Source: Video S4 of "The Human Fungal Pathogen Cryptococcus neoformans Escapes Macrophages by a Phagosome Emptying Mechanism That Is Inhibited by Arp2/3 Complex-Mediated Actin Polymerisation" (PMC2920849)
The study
The authors let macrophages take up the fungal pathogen Cryptococcus neoformans (antibody-opsonised; strain ATCC90112 unless otherwise stated) and film the host actin cytoskeleton and the phagosomes that hold the yeast.

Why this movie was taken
Similar imaging had been done in a mouse macrophage-like cell line expressing actin-GFP; this movie repeats it in a primary human macrophage, derived from blood monocytes. The cell transiently expresses Lifeact-GFP, a peptide that binds filamentous actin (grey, brighter where there is more signal). The yeast is not fluorescently labelled. No drug treatment is mentioned. Live confocal z-stacks were taken every 30 s; the movie has 26 frames. There are three grey panels, apparently orthogonal views of the same cell: probably x,y at top left, with side views at top right and bottom left. This layout is inferred, not labelled. The patterned area at bottom right is empty software background. No clock or scale bar is printed, and the time since uptake is not given.

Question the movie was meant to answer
How is filamentous actin distributed in three dimensions in an infected primary human macrophage, and does this change over time, including around the phagosome?

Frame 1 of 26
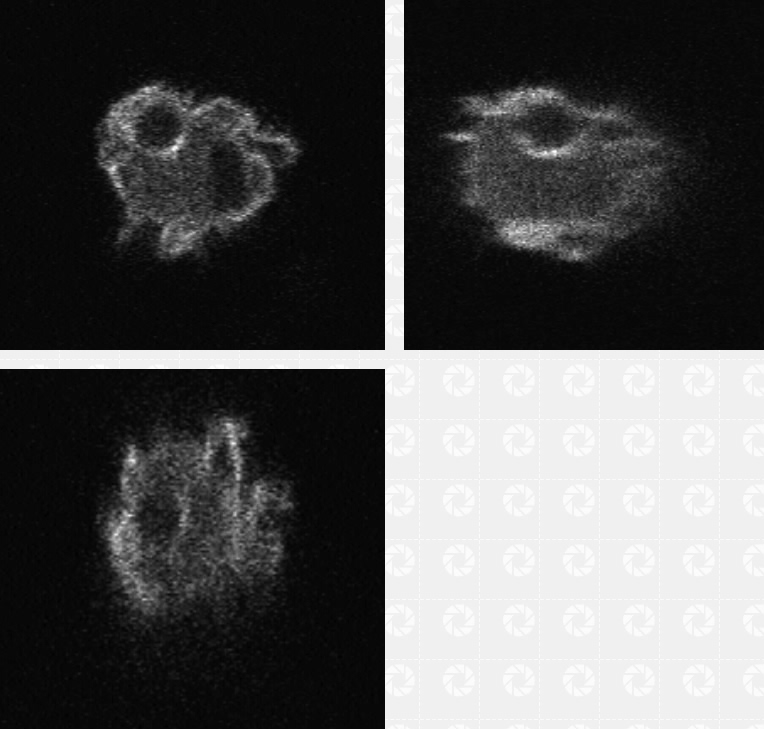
This primary human macrophage carries a cortex of filamentous actin under its membrane, which it remodels through Arp2/3-driven branching, severing and myosin contraction to ruffle, spread and engulf prey. In phagocytosis generally, antibody on the yeast engages Fcγ receptors, actin pushes the membrane around the particle, and that actin is normally stripped away soon after the cup closes so the phagosome can fuse with endosomes and lysosomes. Cryptococcus can survive inside this compartment and sometimes leaves it, so the experiment asks whether filaments later return to the phagosome.

At this moment the cell is polymerising actin mainly at its surface: Lifeact-GFP is concentrated in the cortex and in short protrusions or ruffles, over a dimmer interior that includes unbound probe. Near one edge, a round Lifeact-free space is probably a yeast-containing phagosome, with the unlabelled fungus excluding the probe. Its rim is uneven, strongest on the side facing the cell interior, and the side view shows the same arc, so some filaments may already line the phagosome there; on its outer side, cortex and rim cannot be separated. A larger dark region across the cell could be a second phagosome, a vacuole or the nucleus. One time point cannot tell whether this partial coat is growing, fading or stable.

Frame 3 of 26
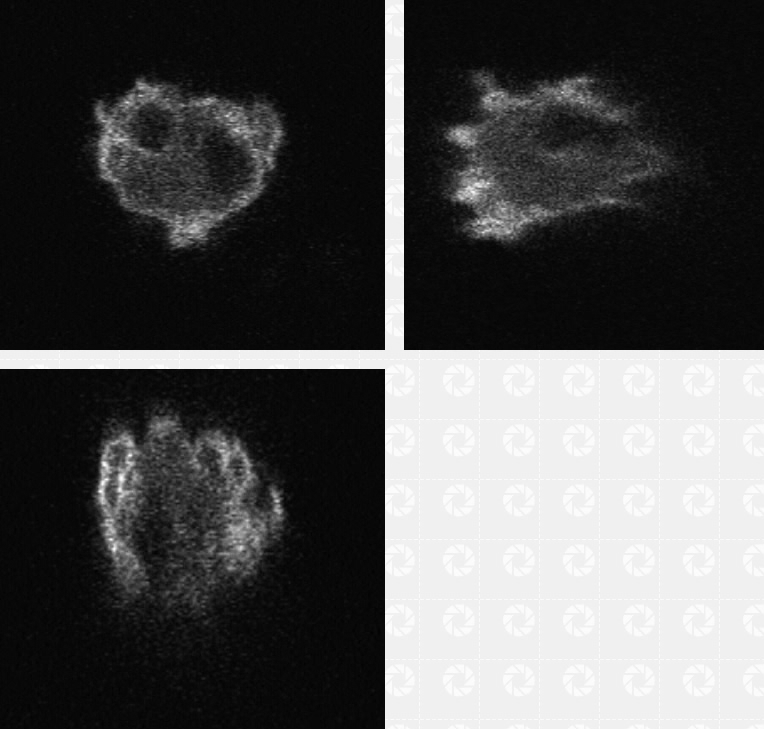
The macrophage is dismantling the actin on the inner side of the presumed phagosome while keeping its cortex. The bright Lifeact arc dims sharply within the first 30 s and is only faint by 1 min, in both the face-on and side views, yet the round yeast-sized space persists. The yeast therefore probably remains enclosed as its partial coat disassembles. Loss this fast fits filament severing and depolymerisation, probably by cofilin, once Arp2/3-driven nucleation stops. The face-on section stays at the same depth, close to the middle of the lumen, so a changed cut does not explain the fading there. Because the arc was already present at the start, this could be the end of a transient assembly or late clearance of uptake actin.

Meanwhile, the cell turns over its surface actin: some lateral protrusions retract or fold in, while Lifeact-rich knobs build at one end of its depth. These could be ruffles or adhesive structures, depending on which end faces the substrate.

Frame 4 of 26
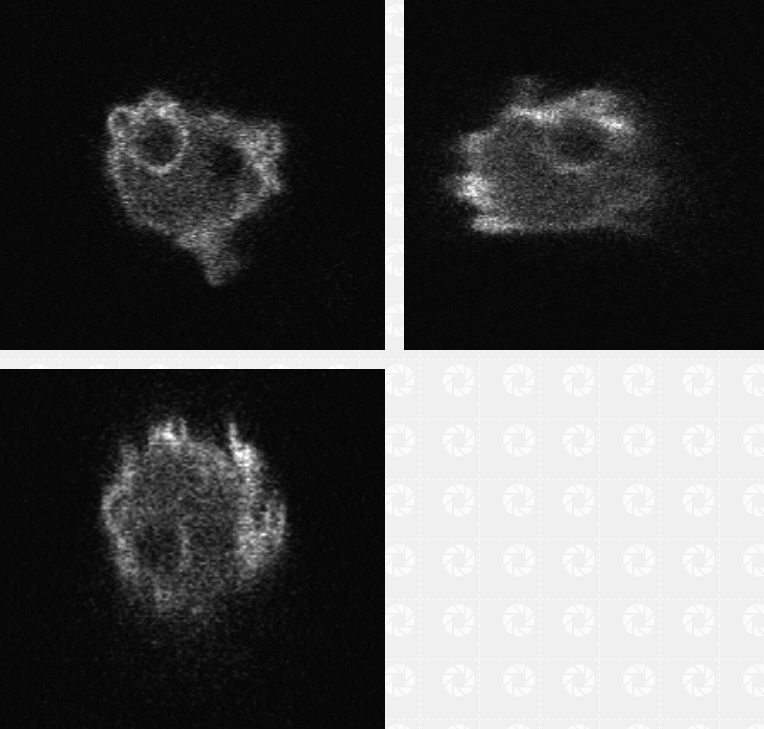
The macrophage now has filamentous actin around the presumed phagosome again, and more completely than at the start. Within 30 s, Lifeact outlines almost its whole circumference in the face-on view, and matching arcs border the dark lumen in both side views, so this is probably a thin shell rather than a one-sided patch. Regrowth this fast fits renewed nucleation on the phagosome membrane, probably by Arp2/3, drawing on cytosolic actin monomers. It weakens my earlier idea that uptake actin was simply being cleared, and favours repeated assembly and loss. The phagosome has shifted in depth, but all three views still cut it near its middle, so resectioning is unlikely to have created the shell.

The cortex is remodelling just as quickly: one protrusion lengthens outward, the looped folds in one side view are replaced by a thin spike and a bright tuft, and a small loop forms beside the phagosome, probably a folded ruffle.

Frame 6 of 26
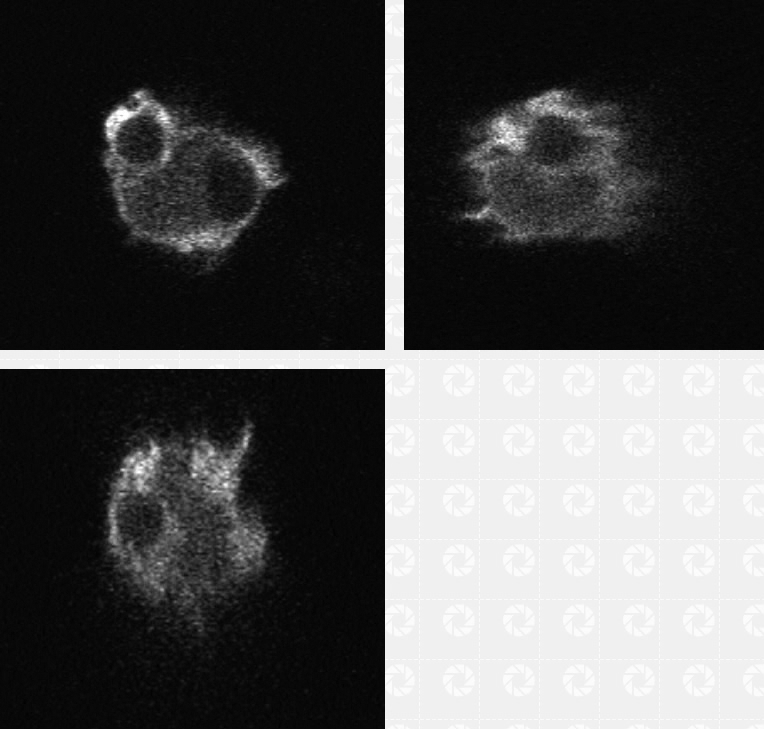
The macrophage keeps its phagosomal actin for this whole minute: the shell closes into a brighter, near-complete ring within 30 s, then becomes lopsided. By the end, Lifeact is densest on the outer side, where the phagosome meets the cortex, while the cell-facing rim remains but is thinner. Both side views also show signal around the lumen, supporting a shell in three dimensions. The outer thickening probably combines phagosomal filaments with cortex and the small neighbouring fold, which is no longer separate.

The phagosome now bulges from the cell body, perhaps because cortical contraction draws cytoplasm away around a stiff yeast; nothing shows the yeast leaving. The long lateral protrusion blunts in the first 30 s. It is then nearly absent above an actin-rich cortex, but the face-on section has followed the phagosome to another depth, so it may have retracted or left the section. The spike lengthens, then tilts.

The larger dark region expands without a comparable distinct coat, and resectioning probably explains much of this; a nucleus or vacuole remains possible.

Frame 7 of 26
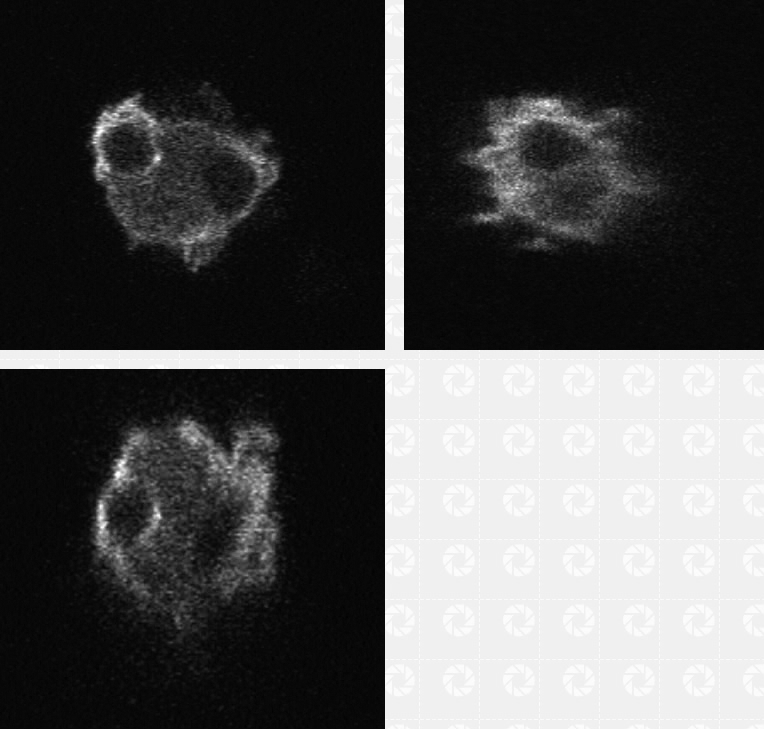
The macrophage still holds actin around the presumed phagosome but redistributes it: the heavy outer accumulation thins, while a crisp Lifeact rim persists on the cell-facing side, with a small bright focus. In one side view this inner arc is now sharply defined and lies well away from the cortex, the best evidence so far that these filaments belong to the phagosome. This side section crosses the phagosome off-centre, through the focus, so the arc shows the densest part of the coat. The coat looks weaker toward the ends of the lumen in depth, so it may be patchy, although blurring in depth could also produce this. Local nucleation and severing could reshape such a shell within 30 s.

At the cell surface, the dense tufts give way to thinner folds. In the side view that showed the spike there is now a broad, curled flap beside a deep cleft. Because that section has moved across the cell, the flap could be another part of the same ruffle or a different fold. Elsewhere a short lateral protrusion extends, so cortical assembly continues alongside the phagosomal actin.

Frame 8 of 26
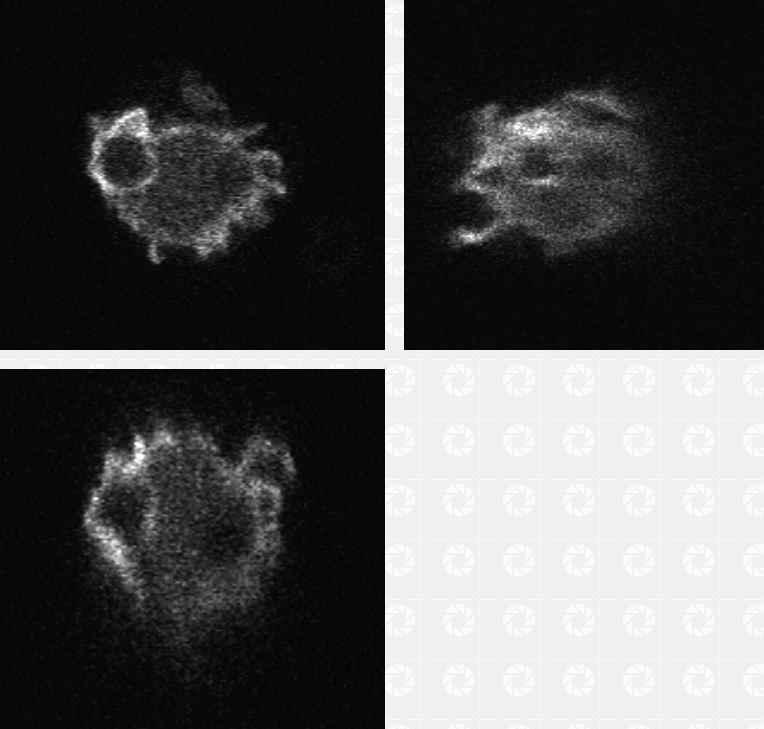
The macrophage keeps its actin coat on the presumed phagosome but evens out the cell-facing side, while filaments build up beside it. In the face-on view, Lifeact still encircles the lumen; the inner rim stays about twice as bright as the cytoplasm, but its small focus has gone, and a dense, pointed fold now caps one shoulder where phagosome meets cortex. The focus was therefore short-lived, probably a brief excess of nucleation over severing at one spot. The side views change mainly because their sections have moved. One now cuts the middle of the phagosome, away from the former focus, and its inner arc is softer. The other grazes the cell-facing edge, so its smaller lumen and short, bright bar are probably the inner coat seen in a shallow slice.

The surface ruffles vigorously: the curled flap now looks like a nearly closed loop, and elsewhere a bright-tipped arm borders a deep, open cup. These resemble macropinocytic ruffles, though no sealing or uptake is visible.

The larger dark region fades face-on but remains in a side view, so it probably shifted in depth.

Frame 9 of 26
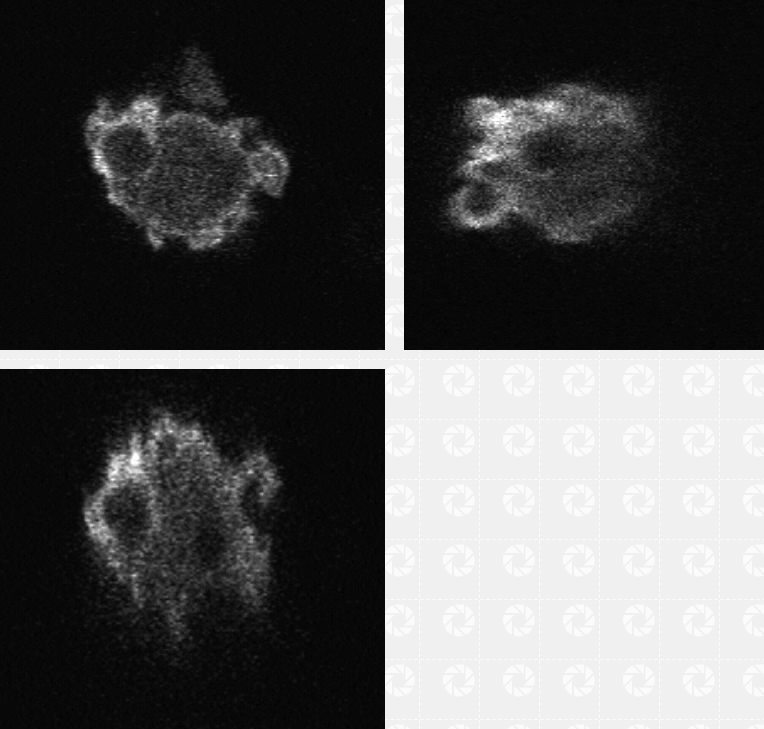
The macrophage begins losing actin from the cell-facing side of the presumed phagosome while its surface ruffles keep folding. Face-on, the middle of the inner rim dims toward the cytoplasmic signal, and the bright bar beside the lumen in one side view is nearly gone, although that section still passes close to the phagosome's inner edge. This fits filament disassembly outpacing nucleation, as in the first minute. However, the other side view shows a clear oval lumen with diffuse signal on both sides, so the coat is weakened and uneven rather than clearly lost.

At the surface, the bright-tipped arm and its deep cup have become a complete Lifeact ring around a dark lumen within 30 s, in a section at almost the same place. The ruffle has probably curled over to meet the cell body, as in macropinocytosis, but one section cannot show sealing. The nearly closed loop in the other side view now looks like an open hook, but that section has moved, so the loop need not have opened.

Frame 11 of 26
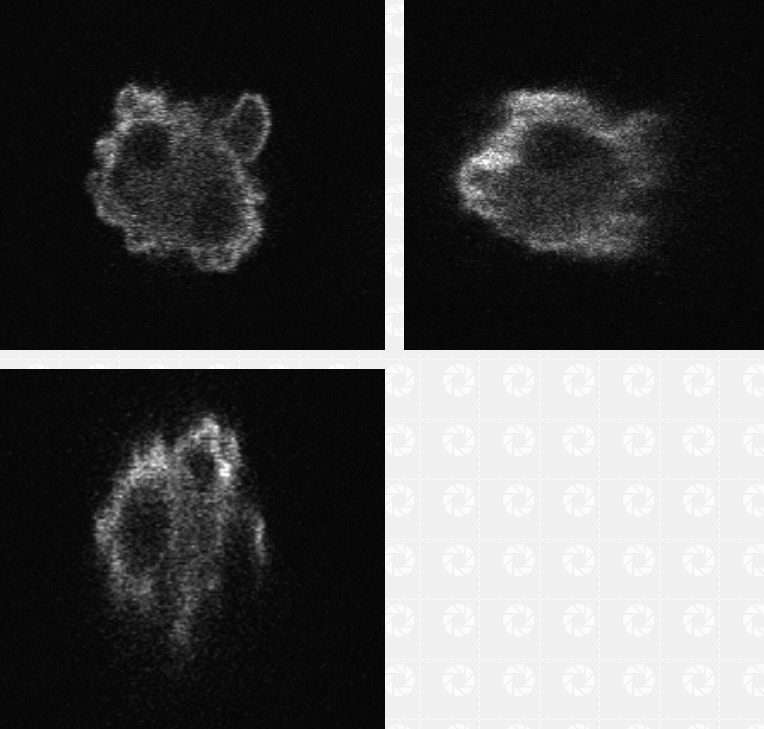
The macrophage continues to lose the actin on the cell-facing side of the presumed phagosome. Face-on, the inner rim weakens at each 30 s step and ends almost indistinguishable from the cytoplasm. One side view keeps a thin Lifeact line along this inner face for the first 30 s, while the outer cortex thickens, but by the end the line is blurred and the outer cortex has thinned too. Severing still outpaces nucleation here, and the coat fades over about 1.5 min rather than at once. The yeast-sized lumen persists. It looks longer in depth although the sections pass near its middle, so an actin-poor space may adjoin it, or its ends may be harder to see without a coat.

At the surface, a protrusion first filled with diffuse signal gains a Lifeact-rich tip, then a thin, continuous outline. If it is one structure, it may be a bleb rebuilding its cortex after pressure pushed the membrane out; a ruffle moving through the section could look similar. The earlier ring-shaped fold shrinks, then merges into the edge without a visible internalised vacuole, leaving macropinocytosis unproven.

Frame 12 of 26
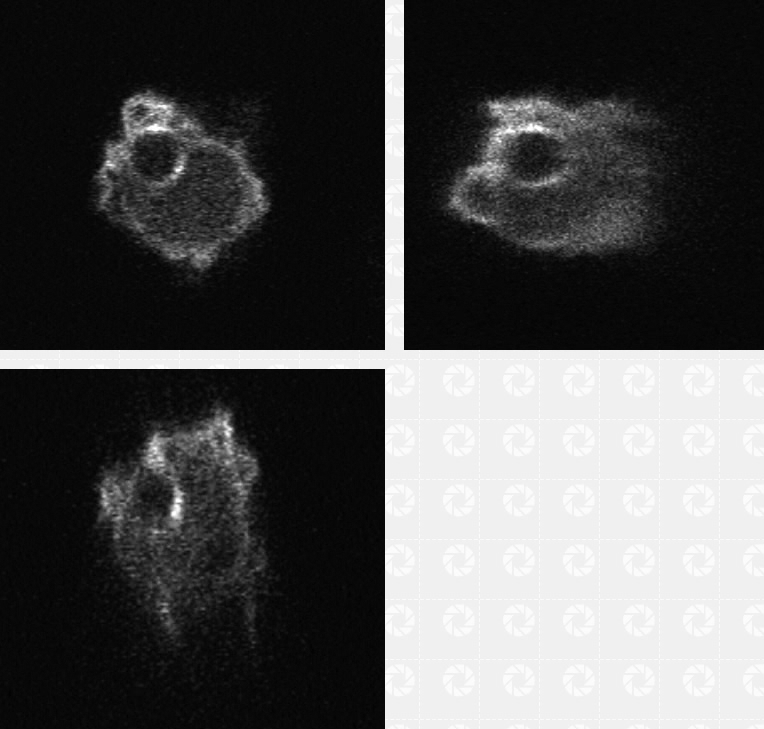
The macrophage has rebuilt a dense actin shell around the presumed phagosome within 30 s of its inner rim being almost indistinct. Lifeact now forms a sharp rim in all three views. It is brightest on the cell-facing side and beneath a small cortical fold, and weaker toward the nearest lateral edge, so the shell is three-dimensional but uneven. Much of it is now separated from the cortex by cytoplasm, the clearest evidence yet that these filaments belong to the phagosome. A third strengthening after losses favours repeated assembly and disassembly, probably through local bursts of Arp2/3 nucleation on the phagosome membrane.

The lumen is also rounder and much shorter in depth. A stiff yeast is unlikely to shrink this fast, so the previous elongated space probably reflected a different cut or included another actin-poor region. The shift may exaggerate the brightening, but is unlikely to create matching rims in every view.

The outlined, bleb-like protrusion is gone, leaving faint haze; it may have retracted or left the section.

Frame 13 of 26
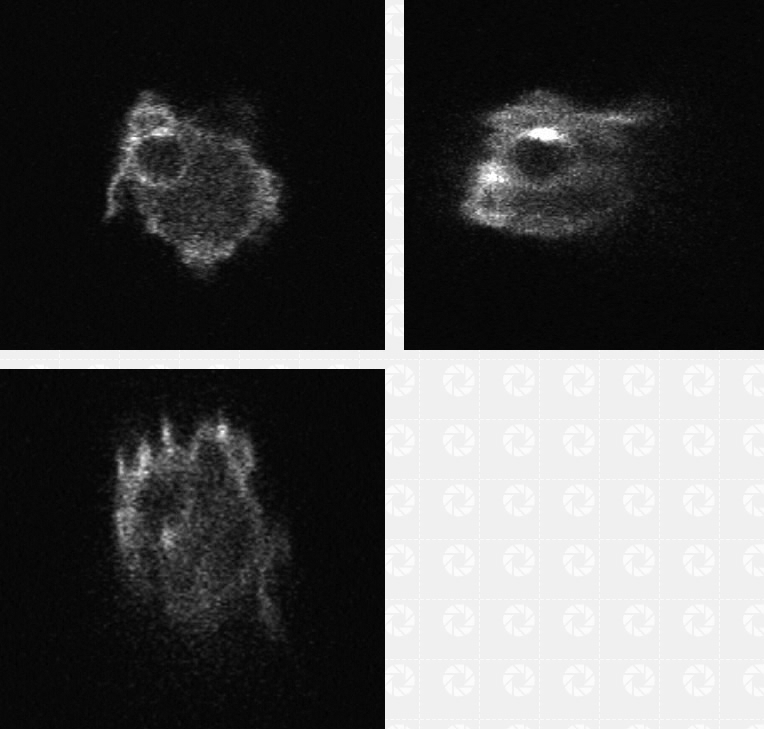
The macrophage is converting its actin shell around the presumed phagosome into a lopsided one, losing filaments on the cell-facing side while concentrating them in a dense cap beneath the cortical fold. In one side view this cap becomes the brightest structure in the cell within 30 s, while the opposite rim almost disappears. The other side view loses its inner bar, leaving a small focus near one depth end of the lumen. Face-on, a thin, fairly complete rim remains, so the coat has not been fully dismantled. Local nucleation outpacing severing at one patch would produce this, so assembly is probably controlled locally rather than over the whole membrane. The cap is much weaker face-on, suggesting that it is small and that the sections cross it unequally; part of the apparent redistribution may be a changed cut.

At the surface, a slender arm projects beside the phagosome, and several Lifeact-rich spikes appear at one depth end, probably ruffles cut edge-on. Another cortical patch brightens near the lumen but remains distinct from its cap.

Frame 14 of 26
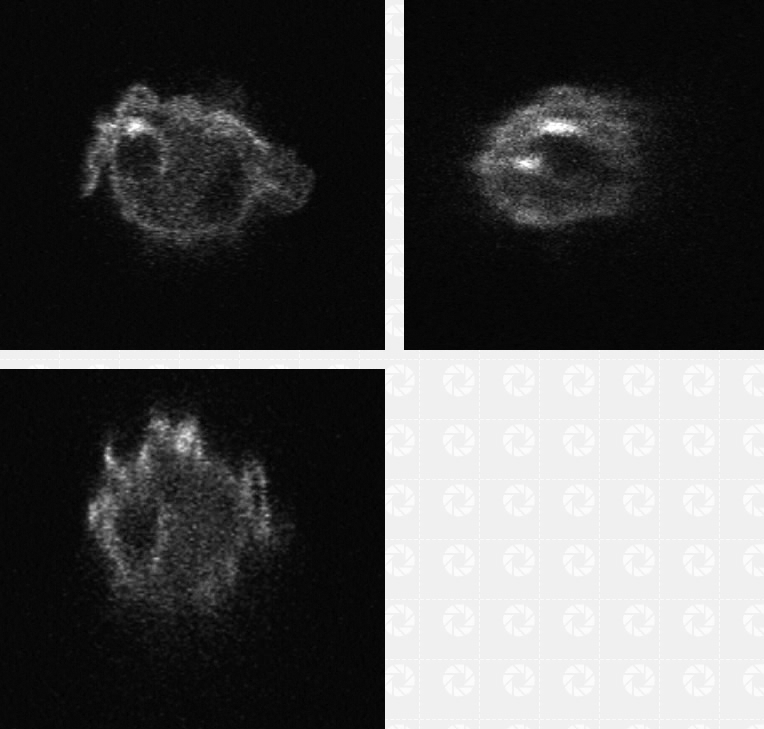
The macrophage keeps the dense actin cap on the presumed phagosome while the rest of the coat stays thin. The cap is now also bright face-on, where the section has moved closer to its middle, so it is a substantial patch rather than an artefact of one section. The cell-facing rim is not stronger face-on, but one side view shows it as a long, thin Lifeact arc between lumen and cytoplasm, while the other shows a second dense patch at one depth end of the lumen, well inside the cortex. This could be a new nucleation site on the phagosome or the neighbouring cortical patch, now closer to the cap. Two dense patches on a thin shell fit locally controlled assembly.

On the opposite side, the cell has a smooth, rounded protrusion. The face-on section now lies deeper, where a side view showed only a shallower bulge 30 s ago, so the protrusion probably grew outward in this interval. Diffuse signal fills it, a thin rim bounds it and a Lifeact band crosses its base. This is probably a bleb: pressure detaches membrane from the old cortex, which remains at the base while a new one forms outside. The larger dark region reappears nearby without a dense coat.

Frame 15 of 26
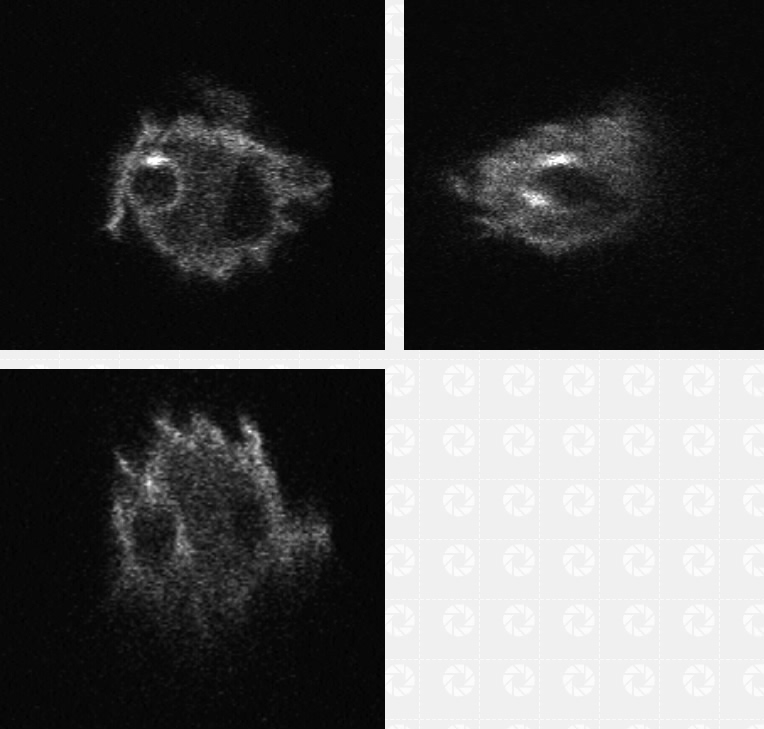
The macrophage keeps both dense actin patches on the presumed phagosome and completes a thinner shell between them. As cell and phagosome shift, the two patches move together and keep their places beside the lumen. The second is therefore probably also on the phagosome rather than in the neighbouring cortex, which settles much of my earlier doubt. Face-on, Lifeact now forms an almost closed ring under the cap, and the other side view shows a rim on both sides of a rounder lumen, with a focus near one depth end. Persistence for at least 30 s suggests sustained local nucleation, although filaments within the patches may be turning over. The coat remains weak toward the opposite depth end, where blur limits the reading.

The presumed bleb keeps its reach but becomes narrower and irregular; its edge is thicker toward the tip and its basal band less distinct. This fits a new cortex assembling under the bleb membrane while the old one at the base is dismantled, without retraction yet. Nearby, the larger dark region is clearer but still lacks dense patches.

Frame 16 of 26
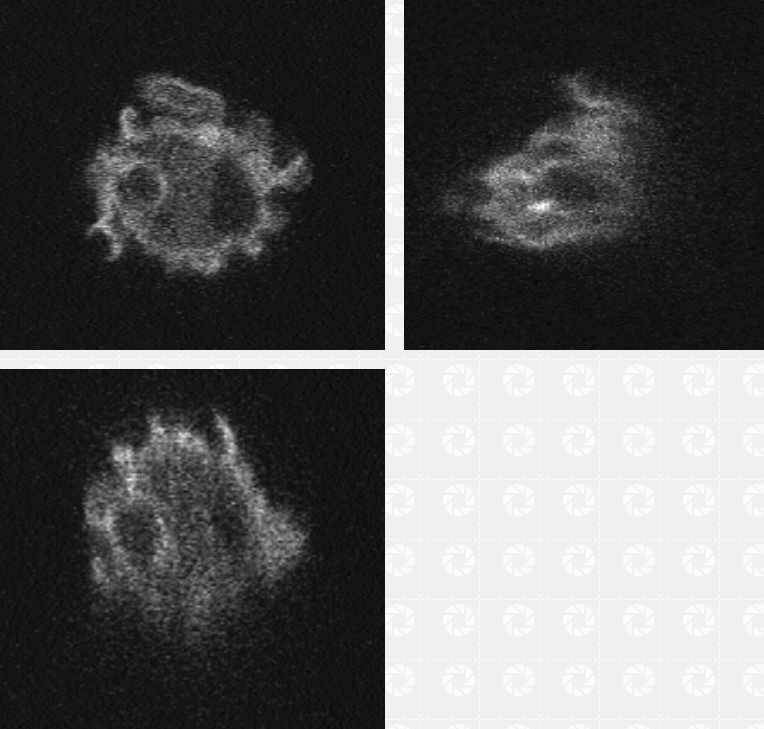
The macrophage dismantles one of the two dense actin patches on the presumed phagosome while the other persists but weakens. The cap under the cortical fold disappears face-on and falls to about the level of the rim in the side view, whereas the second patch stays compact beside the lumen and loses about a third of its signal relative to the cytoplasm. The whole image, background included, is displayed brighter, so scaling cannot explain these losses, and the sections still cross the middle of the phagosome. Different rates of loss support local control, with nucleation probably stopping first at one site and severing clearing it within 30 s. A thinner, uneven Lifeact rim still surrounds the lumen face-on, so the coat is reduced rather than stripped.

At the surface, a faint haze becomes a broad, Lifeact-edged looped fold, with a hooked projection in one side view, probably a ruffle rising or entering the section. The presumed bleb has narrowed face-on into a curled arm but remains broad in depth, so it may be retracting or turning into a ruffle.

